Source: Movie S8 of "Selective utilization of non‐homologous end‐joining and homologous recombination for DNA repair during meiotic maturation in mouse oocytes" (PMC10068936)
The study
The authors damage the DNA of oocytes from three-week-old ICR mice with etoposide, block one of two double-strand break repair pathways (non-homologous end-joining with SCR7, or homologous recombination with the Rad51 inhibitor B02), and test what this does during meiotic maturation in culture.

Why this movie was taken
It is one of two examples of the etoposide plus B02 condition (the lower row of the figure); control and etoposide-only oocytes were filmed for comparison. Oocytes were exposed to etoposide for 30 min at the germinal vesicle stage, then matured with B02. Live dyes label chromosomes (SiR-DNA) and spindle microtubules (SiR-tubulin), imaged on an inverted widefield microscope. The frames show green and yellow-orange signal; the paper's text does not say which colour is which dye. Single panel; no clock or scale bar is readable, and the frame interval is not stated.

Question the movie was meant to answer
How do the chromosomes and spindle behave during meiotic maturation in an oocyte with damaged DNA when homologous recombination is inhibited?

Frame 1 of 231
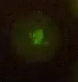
This is a fully grown mouse oocyte held in its first meiotic division, with paired homologues still joined by crossovers. Normally its large nucleus, the germinal vesicle, breaks down as CDK1 activity rises. Lacking centrioles, the oocyte then builds a spindle from many microtubule-organizing centres, aligns the bivalents, moves the spindle to the cortex by actin and expels half the homologues in a small polar body.

Etoposide traps topoisomerase II on cut DNA, leaving double-strand breaks. B02 hinders Rad51 from loading onto resected ends, so repair by homologous recombination should falter. Oocytes are known from other work to have a weak G2 DNA-damage checkpoint, so many enter M phase with breaks; the test is whether the chromosomes and spindle still behave normally.

At present the oocyte is undivided, with no polar body visible. Its labelled material sits in one compact, uneven mass near the cell centre, roughly a quarter to a third of the cell's width, with a few faint spots beside it. That probably represents the germinal vesicle or chromosomes and microtubules gathered just after its breakdown; the spots could be microtubule-organizing centres. Because the dye assignment is unknown and the image is blurred, neither a bipolar spindle nor individual chromosomes can be identified.

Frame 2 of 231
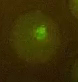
The oocyte's chromosomes and microtubules are probably still being gathered into one assembly, the stage before a bipolar spindle takes shape. The labelled mass is now more compact and rounded: the notch in its side has filled, and it holds several brighter clumps. The two faint spots beside it are no longer seen there, while one small spot sits at its edge. In normal mouse oocytes, microtubule-organizing centres are drawn in around the chromosomes after germinal vesicle breakdown, forming a microtubule ball. That would fit, but the spots may simply have left focus.

The mass also lies off-centre, displaced by about a tenth of the cell's diameter while the oocyte's outline stayed nearly in place. Rolling of the oocyte or a focus change could explain this in a single step, so it is not yet evidence of actin-driven spindle migration. The whole field brightened, so the stronger signal does not show microtubule growth. No polar body is visible, and no effect of the damage can be judged yet.

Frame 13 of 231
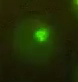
The oocyte appears still to be in early spindle assembly, with its chromosomes and microtubules held together in one mass that has not settled into a stable bipolar shape. The mass lengthened briefly, then returned to a compact, rounded form with an uneven bright core and a dimmer rim. That could be a microtubule ball remodelling around condensed bivalents, but a body turning end-on or leaving focus would look the same, so this is not evidence of a spindle forming and collapsing.

The mass now stands out more strongly while the surrounding cytoplasm has darkened. Chromosome-driven (RanGTP) microtubule nucleation or tighter chromosome packing would concentrate signal this way, though continuing dye uptake or a shift in image scaling could contribute.

The mass stays off-centre without steadily approaching the cortex, so there is still no clear spindle migration. No polar body or chromosome separation is visible. This early pause cannot be attributed to DNA damage or Rad51 inhibition, since normal oocytes also take hours to build their spindle.

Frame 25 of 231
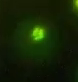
The oocyte is probably in prometaphase I, with bivalents being rearranged within a microtubule mass that still lacks two clear poles. The mass first widened, then shortened into a more upright, rounded form, while bright clumps became distinct around its edge and a small projection on one side was drawn in or left focus. This irregular, changing outline argues against an intact germinal vesicle. In normal mouse oocytes, chromosomes move to the surface of the forming spindle and make a ring-like prometaphase belt; the clumps around a slightly dimmer interior could be such a belt, but chromosomes cannot be told from microtubules here.

The second dye's signal has grown within the mass, consistent with chromosomes and microtubules occupying the same region. The neighbouring cell shows a similar shift, however, so dye loading or image scaling may contribute.

The mass shifted slightly toward the cell centre, not the cortex, and no homologue separation or polar body is visible. Damage still cannot be blamed for this unsettled shape.

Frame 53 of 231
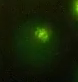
The oocyte is probably still in prometaphase I, its bivalents now separating from one another rather than lining up. The compact mass first broke into a few large clumps, then opened into a wider, ragged cluster of many small bright spots with dim gaps between them. By the end it had drawn in slightly around a brighter centre. This suggests that the dominant signal is mainly chromosomal, since a mouse oocyte carries 20 bivalents, although microtubule-organizing centres could contribute some spots and they cannot be counted here. Growing microtubules probably push and pull the bivalents apart; sharper focus could exaggerate the effect.

No plate or pair of poles has formed. In normal oocytes, kinetochore attachments are repeatedly corrected for hours before alignment, so this scatter is not yet a defect.

The cluster has drifted steadily outward by nearly a tenth of the cell's diameter while the outline stayed put. Early migration is possible, but so is slow rolling of the oocyte. No polar body is visible.

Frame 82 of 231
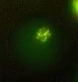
The oocyte is probably still in prometaphase I, with bivalents spreading over the surface of a microtubule ball. The second dye's signal first lay beside the cluster, then came to fill its interior, and the clumps of the dominant signal now surround it as an uneven ring. This supports the second dye being SiR-tubulin and the clumps chromosomes, and it favours the prometaphase-belt arrangement more than earlier views did. Sharper focus may contribute.

Part of the chromosome material has gathered into a bright bar that has persisted while tilting and moving inward from the outer edge. It could be several bivalents lining up, or overlapping chromosomes seen edge-on; entanglement from unrepaired breaks is possible but not shown. Many clumps remain outside it, so no metaphase plate has formed, and no pair of poles is visible.

The earlier outward drift has nearly stopped, which weakens the case for spindle migration. No homologue separation or polar body is visible, and without timing or controls this cannot yet be called a delay.

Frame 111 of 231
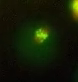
The oocyte is now building a bipolar spindle, and its bivalents are starting to gather between the two poles. The second dye first filled the ball, then emerged beyond the chromosomes as two dim caps on opposite sides, most clearly at the end. Channel misalignment would shift signal to one side only, so this strongly supports SiR-tubulin for the caps and SiR-DNA for the clumps.

The ring of clumps has meanwhile condensed into a thick, ragged band roughly across the axis joining the caps. In normal oocytes, kinesin-5 and sorting of microtubule-organizing centres elongate the ball, while kinetochore attachments and chromokinesins push bivalents toward the equator. The earlier bright bar has merged into this band, which favours early congression over a fixed tangle.

Some clumps still lie outside the band, so alignment is incomplete. The axis points roughly toward the nearest cortex, but the assembly has moved slightly inward, so migration has not begun. Damage has not prevented bipolarity here; no polar body is visible.

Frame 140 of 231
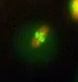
The oocyte has moved from early bipolarity to a clear two-poled spindle with its bivalents massed around the middle, so it is in prometaphase I with alignment still incomplete. The SiR-tubulin caps grew longer and denser, stretching the assembly to about 60% of the cell's diameter. This is probably continued microtubule growth and outward sliding by kinesin-5.

The bivalents did not tighten into a plate meanwhile. The SiR-DNA band took up a smaller share of the spindle only because the spindle lengthened; it still covers nearly half of it and is about as thick along the axis as across. In a control oocyte of the same study, the band shrinks to about a quarter to a third of spindle length once bipolar. Unstable kinetochore attachments or entangled damaged chromosomes could hold bivalents out of line here, though tilt and blur also thicken a band.

A faint spot stays beside the inner pole. It could be an uncongressed bivalent, a chromosome fragment left by an unrepaired break, or a microtubule-organizing centre; this image cannot decide.

The outer pole lies near the cortex mainly because the spindle formed off-centre, while the chromosomes have edged inward, so migration is still not evident. Homologues have not separated and no polar body is visible.

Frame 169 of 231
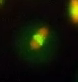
The oocyte is holding a bipolar spindle of nearly constant length, and its bivalents have fused into one dense mass around the middle without flattening into a metaphase plate. The separate SiR-DNA clumps merged into a wedge-shaped band, thicker at one end, that still covers about half the spindle's length. Closer packing or blur could merge neighbouring bivalents, but they have not been drawn nearer the equator. A control and an etoposide-only oocyte of the same study hold bands of roughly a fifth to a third of spindle length at this stage, whereas the other etoposide plus B02 oocyte has a thick mass like this one. Poor congression is therefore likely to be real, though one or two oocytes per condition prove little.

The faint spot by the inner pole faded early in the interval, and a brighter one near the outer half-spindle was later absorbed or lost from focus. This weakens the case for a fixed fragment, but a new faint speck beside the band leaves it open.

The spindle kept edging away from its nearest cortex toward the cell centre. Homologues remain together. In other work, etoposide can hold oocytes here through the spindle checkpoint (PMC4659839), but ordinary metaphase timing would look the same. No polar body is visible.

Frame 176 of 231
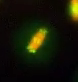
The oocyte has entered anaphase I: its homologues have come apart and now lie at opposite ends of the spindle, a little over half a cell diameter apart. The one intermediate image shows the SiR-DNA mass broken into streaks and clumps along most of the spindle. In a control oocyte of the same study the homologues part as two clean parallel bands, so separation here looks less orderly, through asynchronous release, entanglement or the uneven start; a single view cannot tell which.

Probably APC/C-Cdc20 triggered securin and cyclin B1 destruction, freeing separase to cut arm cohesin (Rec8). Anaphase began from a thick, unaligned mass. Mouse oocytes are known to separate homologues even when bivalents are poorly aligned (PMC4659839), so the checkpoint need not have seen full alignment, and the damage did not keep it engaged.

SiR-tubulin signal rose by more than half and fills the space between the sets, brightest midway, as expected of an anaphase midzone where microtubules overlap. Control spindles brighten likewise. That centre could hide fine DNA bridges or fragments; no large chromosome mass is clearly left behind.

The spindle now sits at the cell centre, so an early furrow here would cut off an oversized polar body unless the spindle still moves outward. No furrow or polar body is visible.

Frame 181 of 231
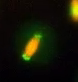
The oocyte is now driving its anaphase spindle toward the cortex while the homologue sets stay apart at its two ends. The whole spindle shifted along its axis by about a fifth of the cell's diameter, far more than the outline or the neighbouring cell, so this is convincing migration. It heads away from the cortex the spindle lay near in metaphase: the set at the formerly inner pole now leads and lies close to the opposite side. The slow inward creep before anaphase ran in this same direction.

Actin is the likely engine, although it is not labelled. In other mouse oocytes, Cdk1 inactivation at anaphase onset triggers formin-driven F-actin that pushes the spindle into the cortex, and this late phase can make up for failed earlier migration (PMC6168559). A control oocyte of the same study also moves its spindle after separation, so late migration need not reflect damage. It makes an oversized polar body less likely.

The sets separated only slightly further, but each tightened into a cap. SiR-DNA faded from the midzone, so the bright centre probably included trailing chromosome arms since drawn poleward. No obvious bridge or lagging mass remains, although fine ones could be hidden. Bulk segregation looks largely complete; no furrow is visible.

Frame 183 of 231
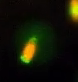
The oocyte has pushed its anaphase spindle further outward, so the leading homologue set now lies essentially at the cortex, probably in late anaphase I. The spindle advanced by roughly a tenth of the cell's diameter, clearly more than the neighbouring cell shifted. Continued actin-driven pushing is the likely cause, though some rolling of the oocyte cannot be excluded.

The leading set has spread into a wider crescent, perhaps flattening against the membrane. The inner set dimmed, and the two now appear slightly closer together; tilting of the spindle could explain both, and this is not evidence of homologues rejoining.

The dense SiR-tubulin bundle has shortened and now abuts the outer set, with thinner signal toward the inner one. That could be early midzone compaction biased toward the future division site, though tilt may contribute, and the signal is saturated at its core. No bridge, furrow or polar body is visible.

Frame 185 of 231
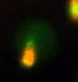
The oocyte has probably begun pushing the outer end of its anaphase spindle out of its round outline, which would be the start of polar body protrusion. The spindle advanced by roughly another 15% of the cell's diameter and turned slightly, while the neighbouring cell barely moved. Its outer end now lies beyond where the cell's round edge would run. In other mouse oocytes, the anaphase spindle itself acts as the ram: formin-driven actin presses it into the cortex until the membrane bulges around it, even when cortical Arp2/3 actin is inhibited (PMC6168559). Rolling of the oocyte could mimic part of this, because the membrane is not labelled.

The outer homologue set has lost its crisp crescent and now shows only as a patch overlapping the SiR-tubulin bundle, and the two sets look about a tenth to a fifth closer together. Tilt of the outer end out of the focal plane explains both better than chromosome decondensation or rejoining, since the inner set remains distinct as a faint cap. No furrow or separated polar body is visible.

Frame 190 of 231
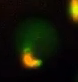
The oocyte's late-anaphase spindle has bent sharply, its outer half swinging sideways along the cell edge while the inner half still points into the cytoplasm. The outer homologue set first crossed to the other side of the spindle's tip, then reappeared as a distinct cap at the end of a nearly right-angled SiR-tubulin bundle. Its return supports the earlier view that tilt or focus had hidden it.

The bend and outer arm lie at or just beyond the round outline, which strengthens the case for a polar body protrusion. The unlabelled zona pellucida probably blocks further outward growth, so the bulge and its chromosomes are deflected along the oocyte surface; cortical flow or uneven furrowing could also bend the midzone. Rolling alone would not kink the spindle. A control oocyte of the same study bends its anaphase spindle just before its polar body separates, so the bend itself is not a damage effect.

The two sets remain apart with no obvious chromosome bridge, though the bright bundle could hide one. No closed furrow is visible.

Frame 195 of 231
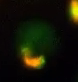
The oocyte is probably in late anaphase or early telophase I, with its two homologue sets moving further apart as the spindle's microtubules are reorganized between them. The straight-line distance between the sets grew by roughly a fifth, mostly because the outer one travelled further along the oocyte surface and spread into a broad crescent capping the spindle end. In normal oocytes, antiparallel sliding in the midzone drives this late elongation, although less tilt or some unbending could lengthen the view.

SiR-tubulin thinned beside the inner set, first narrowing and then dimming sharply, while the outer arm became one thick bundle. Microtubules near the retained chromosomes are probably disassembling as the midzone compacts toward the forming polar body; the inner arm leaving focus could contribute.

The longer outer arm further supports a protrusion deflected along the surface. No separate chromosome mass is visible between the sets, but the bundle could hide fine bridges. SiR-tubulin shows no narrow midbody waist, so neither ring closure nor a separated polar body can be claimed.

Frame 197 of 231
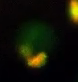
The oocyte is probably in telophase I, with the microtubule link to its retained homologue set largely gone from view and the remaining bundle going with the protrusion. The inner set, which still lies within the round outline, changed from a crisp cap to a diffuse round patch carrying both dyes. An etoposide-only oocyte of the same study shows the same change as its retained chromosomes pass from anaphase to meiosis II. The patch therefore probably represents chromosomes and regrowing microtubules rounding up together, not a nucleus re-forming, with loss of focus adding to the blur.

The thick bundle dimmed, turned obliquely and acquired SiR-DNA signal along its far margin and in a new spot at its inner end. It lies at or beyond the oocyte's edge, so these are probably the expelled chromosomes beginning to spread along the former midzone; the spot could also be a trailing chromosome or fragment exposed as SiR-tubulin dimmed. Only one spot in one view supports that, so it cannot be blamed on unrepaired breaks. No midbody waist or clear gap between the two is visible, so cytokinesis is not proved.

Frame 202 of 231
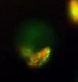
The oocyte's expelled chromosome set appears to be loosening into separate clumps around the microtubule bundle, probably within the newly forming polar body. The bundle lengthened obliquely at the rim of the oocyte's round outline, and SiR-DNA clumps now line its margins and both ends. Its SiR-tubulin peak fell, but total signal hardly changed, so microtubules spread out more than they disappeared. Chromosomes left on the remnant of an anaphase midzone would scatter like this: in a control and an etoposide-only oocyte of the same study, the polar body also holds a bright microtubule mass dotted with chromosomes. The scatter alone is therefore not evidence of damage.

The spot noted before persisted, then became one clump among many, so a lone trailing fragment is less likely, although fragmentation from unrepaired breaks is not excluded.

The other set stays a diffuse patch inside the cell edge and is probably the retained one. In normal oocytes CDK1 activity rebounds without an interphase and a second spindle grows around still-condensed chromosomes; here blur hides any such structure. Without a membrane label or visible midbody, this assignment is likely, not certain, and completed cytokinesis is not shown.

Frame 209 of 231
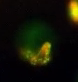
The oocyte's retained chromosomes are probably gathering on a second meiotic spindle, while those in the expelled group disperse further. The diffuse patch resolved into several small SiR-DNA spots, with proportionally more SiR-tubulin at its two ends than in its middle. A blurred bipolar spindle would look like this, as at the start of metaphase II, although one end overlaps the neighbouring array and could borrow its signal. Focus loss over still-condensed chromosomes, not a nucleus re-forming, then explains the earlier haze.

The expelled array swung more upright along the oocyte's side. It is now a cone whose tip, capped by SiR-DNA, stays near the cell's rim, while separate clumps spread along its broad base at or beyond the edge. Total SiR-tubulin is unchanged, so this is mainly reshaping or turning of the midzone remnant inside a probable polar body pressed against the cell. Fragments from unrepaired breaks would scatter this way, but whole chromosomes could too.

The patch and base clumps now form a nearly continuous arc in projection, which may be overlap and does not show that segregation failed. No tight metaphase II plate, midbody or clear gap is visible.

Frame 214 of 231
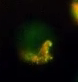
The oocyte's probable polar body array is narrowing into a slimmer, bent column, with condensed chromosomes wrapped around its tip. The SiR-DNA cap there sharpened into a thin crescent and then a hook curling round one side, while the SiR-tubulin cone lost width along its outward flank. Total SiR-tubulin fell only slightly, so bundling or turning of the array is likelier than wholesale microtubule loss.

A beaded line of SiR-DNA runs along that outward flank from the hook toward the base, and a separate fine line spans the inward flank. They could be chromosomes strung along microtubules, or chromatin stretched between groups, as unresolved breaks or entanglement might leave; continuity cannot be proved here. One base clump now stands apart, at or just beyond the oocyte's outline, probably a stray chromosome or fragment on the polar body side.

The retained set blurred again but keeps its pattern, SiR-DNA richest in the middle and SiR-tubulin relatively richest at both ends. This supports a second spindle out of focus, seen next to the expelled array. Its chromosomes have not drawn into a tight plate, and no midbody or clear gap is visible.

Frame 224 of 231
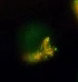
The oocyte's two chromosome groups still lie side by side, and neither forms a tidy plate. In the probable polar body array, the SiR-DNA hook at the tip closed into a pointed clump, while the base spread into a broad, lumpy mass, leaving a wedge. Turning of the array could have hidden the hook. Such disorder is expected of a polar body, whose chromosomes do not need to biorient, so it says little about the egg itself.

The isolated SiR-DNA clump travelled along the outside of the cell edge by about a fifth of the cell's diameter, and its gap from the base widened. The whole array swung the same way, so rolling explains much of this. Its persistence favours a discrete stray chromosome or fragment over a focus effect. The fine SiR-DNA line along the inward flank also persists, perhaps stretched chromatin or chromosomes lying on microtubules.

The retained set has moved to the cell edge as an elongated SiR-DNA band with more SiR-tubulin toward its ends, and it nearly touches the base. That fits an out-of-focus second spindle beneath its polar body, seen in projection; a chromosome link between the groups is not excluded. Loose alignment could reflect unrepaired breaks, but blur prevents a verdict.

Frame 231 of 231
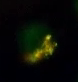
The movie ends with a disordered chromosome array in the probable polar body and, beside it, a blurred spindle-like group that is probably the egg's own. In the array, SiR-DNA at the tip rounded into a compact bright clump, and the SiR-tubulin column behind it became mottled with chromosome signal. Total SiR-tubulin changed little, so its core was rearranged or turned rather than lost.

The isolated clump kept moving along the outer edge, by somewhat over another tenth of the cell's diameter. It outran the base, which weakens rotation as the sole cause and further supports a loose chromosome or fragment. The fine SiR-DNA line still spans the inward flank, so stretched chromatin remains possible.

This oocyte therefore built a bipolar spindle, never tightened its bivalents into a flat plate, entered anaphase, carried one set beyond its outline and probably began meiosis II. The clearest abnormalities are the thick metaphase band, the untidy start of anaphase and the stray clump. Unrepaired breaks could explain them, but B02 cannot be separated here from phototoxicity or ordinary variation. No membrane or midbody is visible, so completed cytokinesis, though likely, is unproven, as is a tight metaphase II plate.

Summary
A mouse oocyte without centrioles builds its meiosis I spindle from many microtubule-organizing centres, aligns 20 bivalents, then separates the homologues and expels half in a polar body. No frame interval is stated, and each image is shown two or three times, so times are frame numbers and apparent pauses mean nothing. Chromosomes and microtubules began as one compact mass (frames 1–25). The bivalents spread into a ragged ring around a microtubule ball (53–82). SiR-tubulin caps, a dye assignment inferred from this geometry, emerged at two poles by 111. The bivalents massed between them but kept covering about half the spindle's length (140–169). Homologues separated from 173, untidily at first, and formed two caps across a microtubule-rich midzone by 178. The spindle then moved to the cortex opposite its earlier position (176–185), probably pushed by actin, and bent along the cell edge by 190, suggesting a polar body protrusion. From 197 the inner, probably retained, set rounded into a blurred patch that later had SiR-tubulin-rich ends, like an out-of-focus second spindle. The other set scattered over a microtubule remnant at or beyond the cell's edge, probably in the polar body, and a stray clump moved away along the outer edge (214–231).

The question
The movie answers partly. Despite etoposide and B02, this oocyte built a bipolar spindle (111–140), entered anaphase (173–176), carried one set to and beyond its outline (181–195) and probably began a second spindle (207–231). Progression was therefore not blocked, although etoposide can arrest oocytes in meiosis I (PMC4659839). Order suffered. Just before anaphase the chromosome band covered about half the spindle length here and in the other etoposide plus B02 oocyte, but about 0.3 in the control and 0.2 with etoposide alone. Homologues parted in streaks, not as the control's two clean bands. Scattered chromosomes after anaphase are weak evidence, because polar bodies in the control and etoposide-only movies also look disordered. Caps appeared about twice as many images into this movie as in the others, which suggests slow spindle assembly only if starts and intervals match. Persistent breaks fit: other work reports that blocking homologous recombination after breaks fragments oocyte chromosomes without stopping meiotic progression (PMC11754672). One or two oocytes per condition cannot prove it, and completed cytokinesis is not shown.

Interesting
First, the spindle crept away from its nearest cortex in metaphase, then after homologues separated crossed to the opposite cortex (176–185). Late migration also occurs in the control, and in other oocytes formin-driven actin powers it and can compensate for failed earlier migration (PMC6168559). I am fairly sure of the direction and order, less of the cause, since rolling contributes. Imaging F-actin and membrane in three dimensions would test it.

Second, anaphase began from a thick, uneven band (169–173). Mouse oocytes can enter anaphase with misaligned bivalents, so the checkpoint may have been satisfied by attachment without alignment; entanglement of broken chromosomes could keep the band thick. Confidence is moderate, because tilt and blur also thicken it. Tracking kinetochores with Mad2 and securin reporters in many oocytes per condition would test it.

Third, the stray clump outran its neighbours along the outer edge, while a fine SiR-DNA line spanned the array's inward flank (209–231). They could be an acentric fragment and stretched chromatin, or whole chromosomes lying loose in the polar body. I am fairly sure that the clump is discrete, but unsure of its identity. Staining centromeres and γH2AX after filming, with confocal sections and a membrane dye, would distinguish these.

